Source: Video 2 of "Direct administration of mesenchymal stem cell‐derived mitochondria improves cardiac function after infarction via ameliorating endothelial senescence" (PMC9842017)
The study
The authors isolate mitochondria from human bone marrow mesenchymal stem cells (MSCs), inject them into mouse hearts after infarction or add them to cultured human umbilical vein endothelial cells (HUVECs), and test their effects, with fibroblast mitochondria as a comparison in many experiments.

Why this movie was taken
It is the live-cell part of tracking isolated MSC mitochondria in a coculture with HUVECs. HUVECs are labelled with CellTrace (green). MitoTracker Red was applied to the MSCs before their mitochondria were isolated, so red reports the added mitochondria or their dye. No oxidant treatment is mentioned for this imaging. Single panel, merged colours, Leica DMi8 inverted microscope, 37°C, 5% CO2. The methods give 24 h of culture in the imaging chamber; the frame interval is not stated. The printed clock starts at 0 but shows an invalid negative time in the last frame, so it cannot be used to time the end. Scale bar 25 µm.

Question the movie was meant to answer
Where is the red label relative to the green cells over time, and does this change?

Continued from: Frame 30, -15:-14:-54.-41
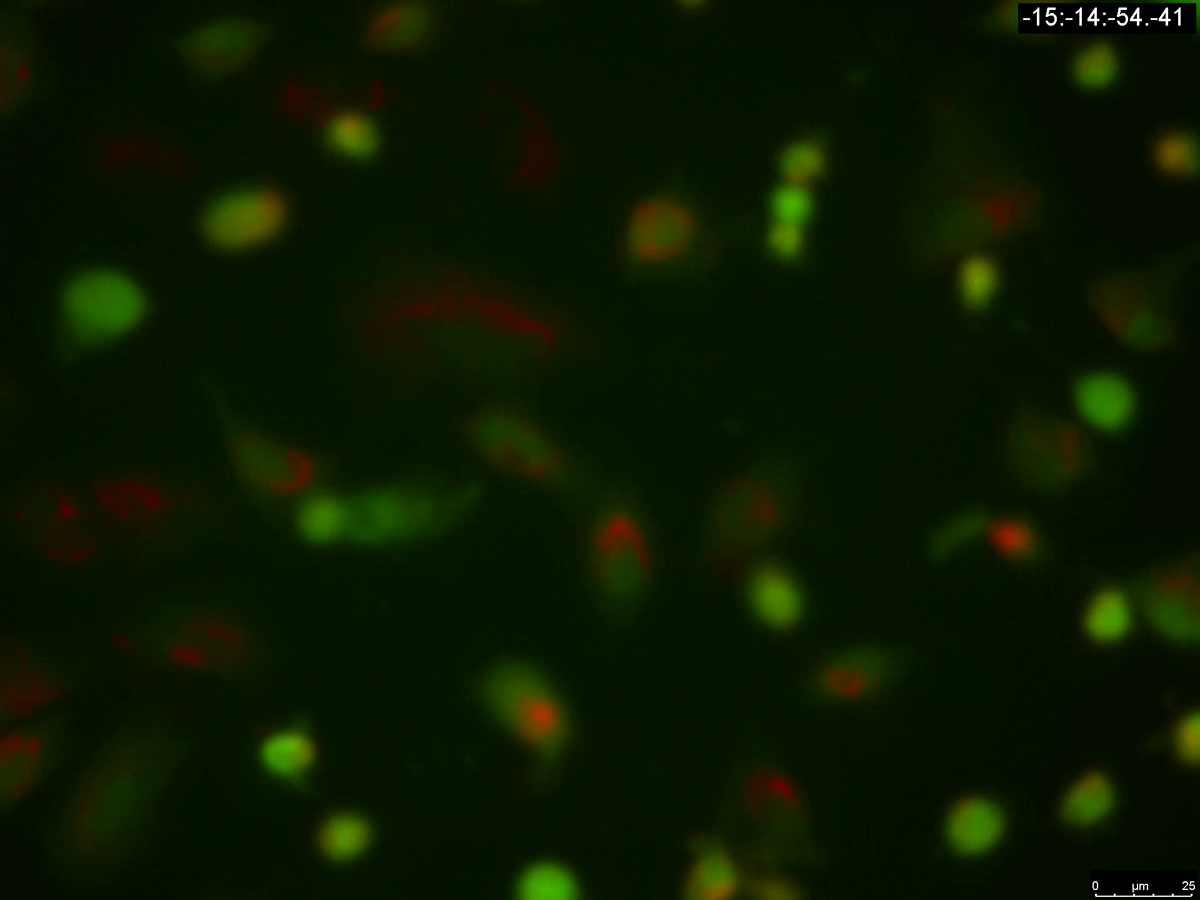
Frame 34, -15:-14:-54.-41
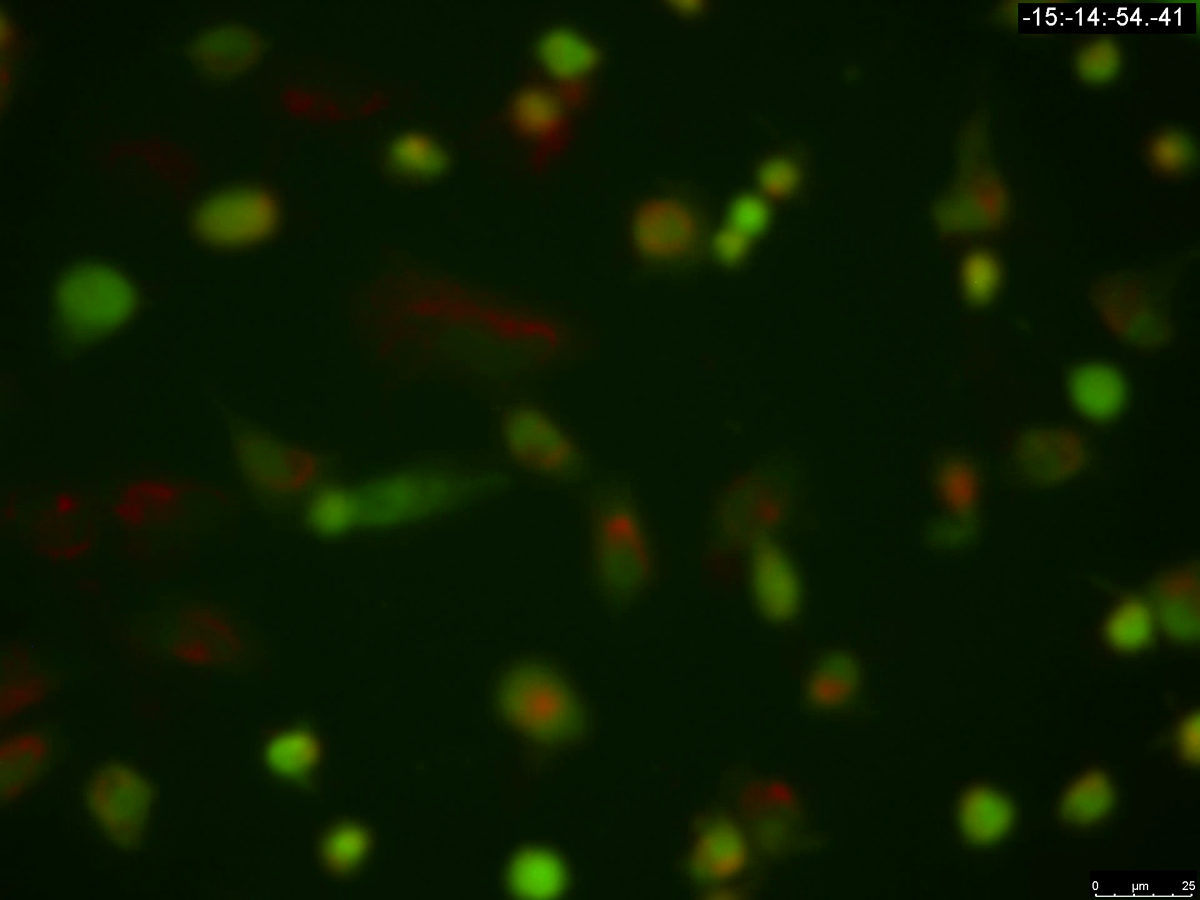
The HUVECs keep contracting, while MitoTracker signal shows no clear overall rise. The long, flat cell at lower left pulls in to a compact body, concentrating its label around the nucleus; the dim cell at upper right follows, leaving a tapered tail. Contraction is therefore reaching cells that had stayed flat, again without evident division.

Cell movement also makes and undoes label overlap. The small body that had slid onto a flat neighbour's MitoTracker arc moves off, leaving that arc in place, so the overlap was not transfer. Meanwhile a MitoTracker-carrying body, probably the spread cell from the top edge after a fast jump, lands beside another arc as a CellTrace-bright cell enters from above.

The small MitoTracker-rich cell swings up, briefly meets a neighbour, then comes back as its tail bends and shortens, so this anchor is flexible. One MitoTracker-poor cell stays elongated and extends its tip, so low label does not always accompany rounding. Uptake versus dye transfer remains unresolved.

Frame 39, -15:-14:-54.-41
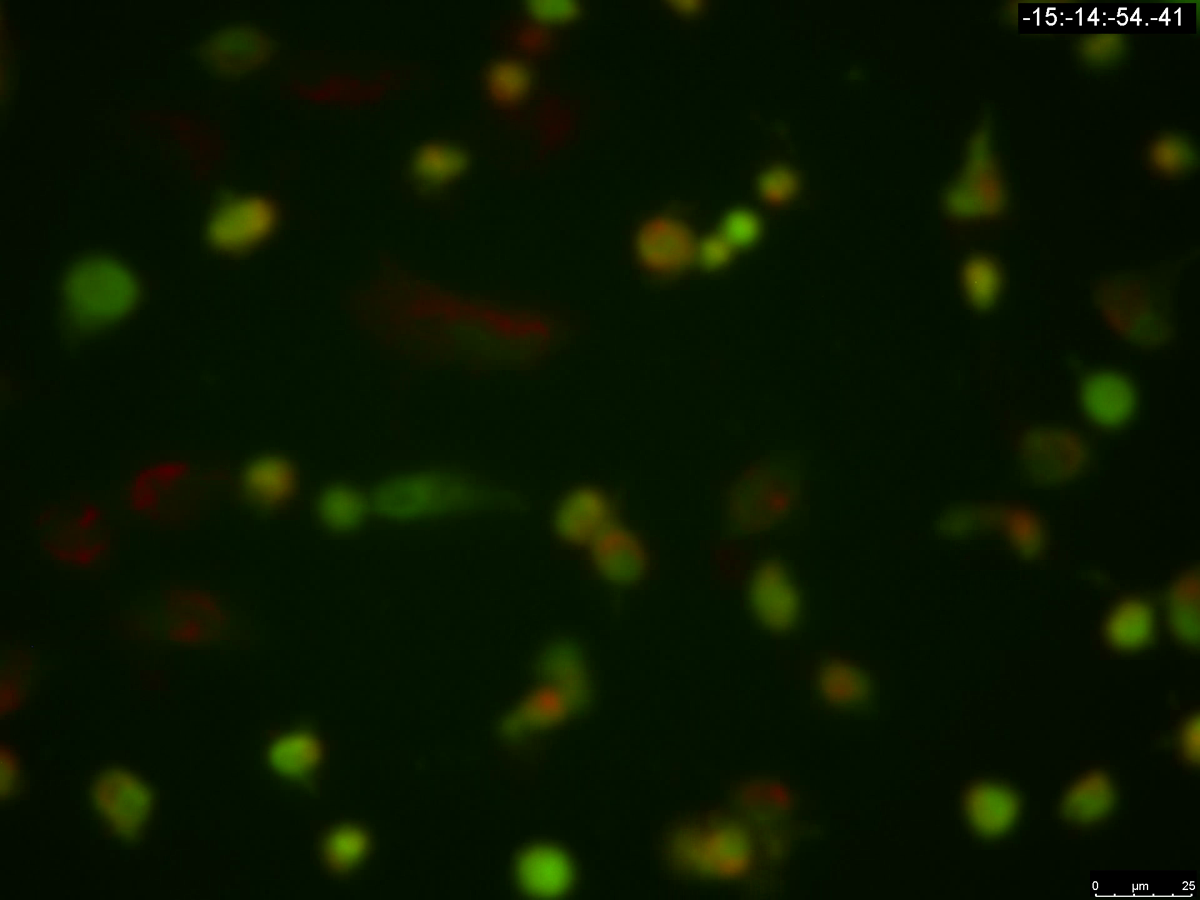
The HUVECs keep contracting, now with strong distortion in cells that have lost their spread shape, and MitoTracker signal starts to fall in some of them. The lower long-rounded HUVEC quickly draws out into a wide CellTrace lobe and a narrow tail, then bends. Its MitoTracker patch stays as one piece in the narrow part, and the lobes never separate, so division is unlikely. Cortical contraction squeezing cytoplasm into a lobe would fit, though two overlapping cells sliding apart remain possible.

This cell and the small MitoTracker-rich cell, two of the most strongly labelled, each lose about a quarter of their MitoTracker signal, while the other long-rounded cell does not. Bleaching alone should dim them all, so falling potential, dye loss or movement out of focus is more likely.

The tapered cell left of the elongated MitoTracker-poor cell pulls in its tail and rounds, so its perinuclear arc blends with CellTrace. The oval cell to the right rounds too, then moves against a neighbour that also rounds. The MitoTracker-poor cell stays elongated.

The small MitoTracker-rich cell swings sideways while its tail stretches out. Flat cells at the left keep their threads. The labels' origin remains unresolved.

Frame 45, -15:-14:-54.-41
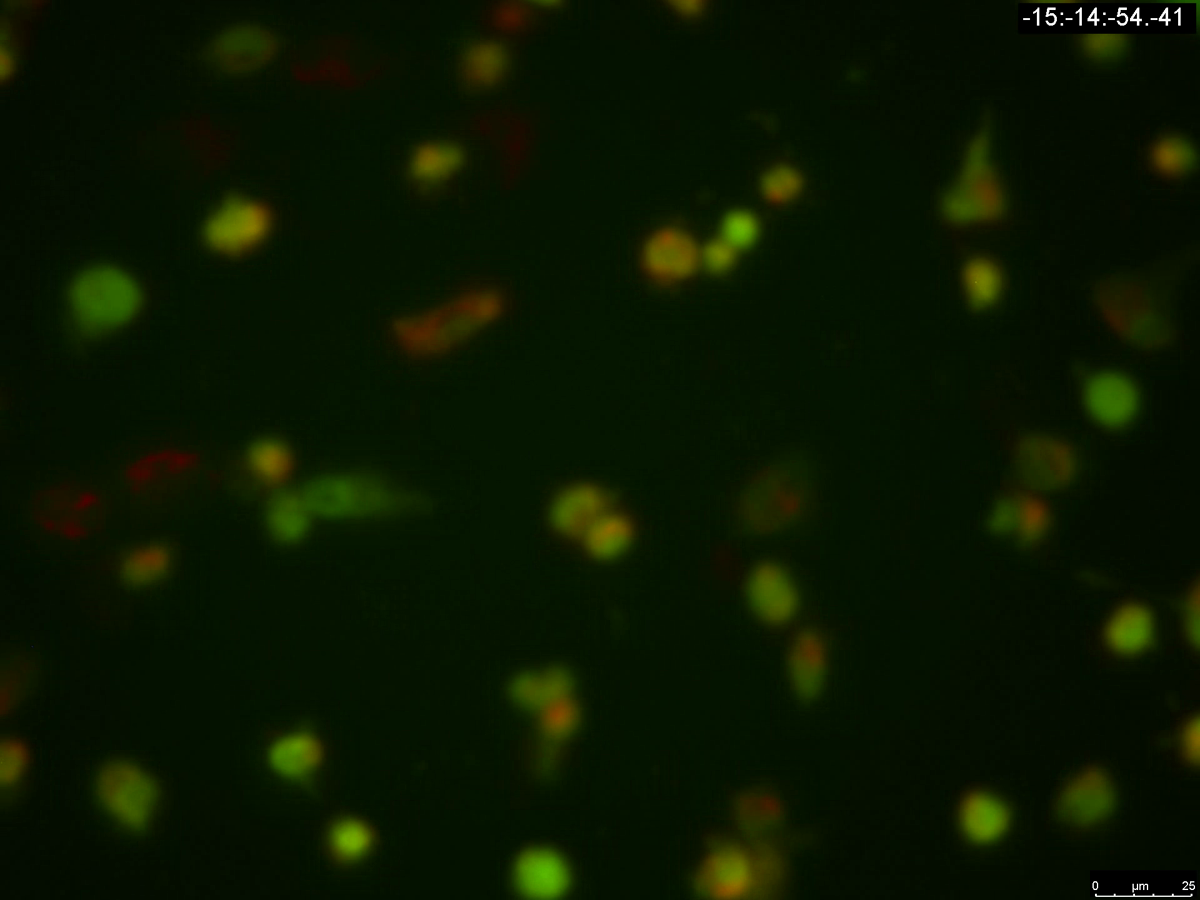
The HUVECs keep contracting, and the large flat cell with the clearest MitoTracker strand now gives way. It dims slightly, then abruptly collapses into a short bar in which strand and CellTrace blend. The flat cell at lower left follows, pulling in and shifting upward. Actomyosin tension overcoming weakened adhesion would fit, and both cells already carried label, so their brighter overlap reflects thickening rather than evident uptake.

The distorted cell at lower centre reshapes into several rounded CellTrace lobes around one MitoTracker patch. Large blebs are possible, as is a cluster of overlapping cells; neither division nor death is shown.

The small MitoTracker-rich cell's stretched tail shortens into a round lobe beside it, so this anchor stretches and recoils.

The elongated MitoTracker-poor cell travels about 20 µm leftward, its tapered end trailing, still polarised and motile despite low label. It closes on the compact, CellTrace-bright body that has stayed beside it since the start and that also shifts left. Two flat cells at the left keep their arcs; uptake versus dye transfer remains unresolved.

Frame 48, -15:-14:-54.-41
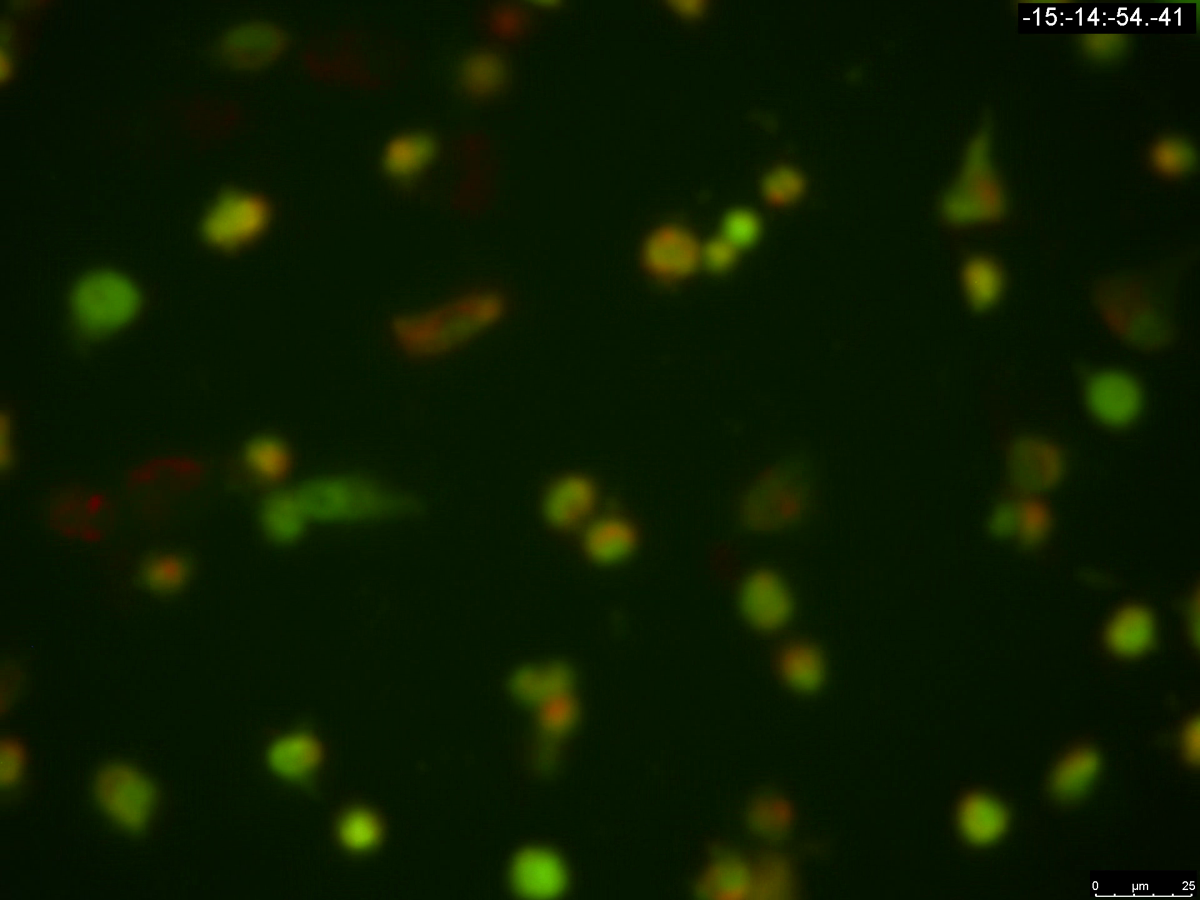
The HUVECs are mostly settling into the contracted state, and label falls in some of the remaining flat cells. MitoTracker arcs dim by roughly a fifth in one flat cell at the left and in another at the top, and the left cell's threads become less distinct. The adjacent flat cell at the left keeps its label, including a bright rod, so field-wide bleaching or focus drift does not easily explain the difference; falling mitochondrial potential or fragmentation could. Thick, rounded cells stay bright, so label location now depends heavily on cell shape, and no new uptake is evident.

Two more cells contract. The spindle-shaped cell right of centre first tilts, then rounds, bringing its MitoTracker patch to one side, while the flat-edged cell near the lower right narrows into a brighter oval. The lower-left cell that had recently pulled in rounds further and drifts back toward the lower right.

The touching central pair moves apart by about 4 µm, each cell keeping its own label, so contact is reversible and no transfer is seen. The collapsed bar neither rounds nor respreads, and the MitoTracker-poor cell stays elongated but nearly stops moving.

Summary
The HUVECs acquired MitoTracker label, then many lost their spread shape. At 0 h they formed a sparse, attached layer, and the brightest MitoTracker sat in one body about 10 µm across beside a cell. That body lost about 90% of its signal by 4 h. Meanwhile faint label appeared in many HUVECs, including distant ones, already as perinuclear threads and rings by 4-6 h. These sharpened by about 12 h, strengthened modestly past 16 h, levelled off, and later faded in some cells. They look like mitochondrial networks, but whether they contain donor mitochondria or HUVEC mitochondria stained by transferred dye is unknown.

Two cells rounded at about 8–10 h. After the clock became invalid, only order is known; if the earlier two-hour spacing continued, the film would span about four days, well past the stated 24 h. In this late phase rounding spread across the field, reaching even the large flat cell with the clearest strand, and labelled area fell by about a third or more. Actomyosin contraction with weakening adhesion is the probable mechanism; its trigger is unknown. Rounding stacked both labels in depth, increasing their overlap without evident uptake. Some cells stayed motile, and no division was confirmed.

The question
Partly answered: the label's location changes clearly, but the movie does not show how. At 0 h MitoTracker is mainly in one body outside the brighter cell bodies, with a few specks. By about 6 h it lies around or beside many HUVEC nuclei as faint threads and patches, and by about 12 h as distinct threads and patches within cell outlines. In the final part, mixed labels largely reflect rounding. Several CellTrace-bright cells stay MitoTracker-poor, arguing against simple bleed-through. No particle is seen entering a cell, and widefield depth is limited, so mitochondrial uptake and dye transfer both remain possible.

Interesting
1. Many distant HUVECs gain threadlike label as the large body fades, and by displayed brightness they gain roughly ten times what it loses, so it is probably not the main source. Dispersed mitochondria too dim to see could supply the rest; so could leaked dye, which stains recipient mitochondria without mitochondrial transfer in neurons [PMC13030966]. I am confident of the pattern, not the cause. Test with a genetically encoded donor mitochondrial protein, donor-specific mtDNA, and dye-conditioned medium without mitochondria.

2. HUVECs here round progressively without evident division. In the study's companion field, which has the same caption and nearly identical printed times, cells also gain perinuclear label but most stay elongated or polygonal to the end. Added mitochondria, time and imaging alone therefore may not suffice, and local attachment, density or exposure could matter. Rounding is clear; cause and viability are uncertain. Compare unilluminated, unlabelled and mitochondria-free wells, adding caspase and membrane-integrity reporters and testing a ROCK inhibitor.

3. Some CellTrace-bright cells stay MitoTracker-poor. Many of these round, yet one remains elongated and moves about 20 µm. They could differ in mitochondrial potential, dye export or uptake; low label alone does not predict rounding. Label can also change within a cell: one spread cell's threads blur before it retracts, and two strongly labelled cells lose about a quarter of their signal while another does not. I am fairly sure of the heterogeneity, unsure of its basis. Measure potential with TMRM, block efflux pumps, and track more cells by confocal imaging.

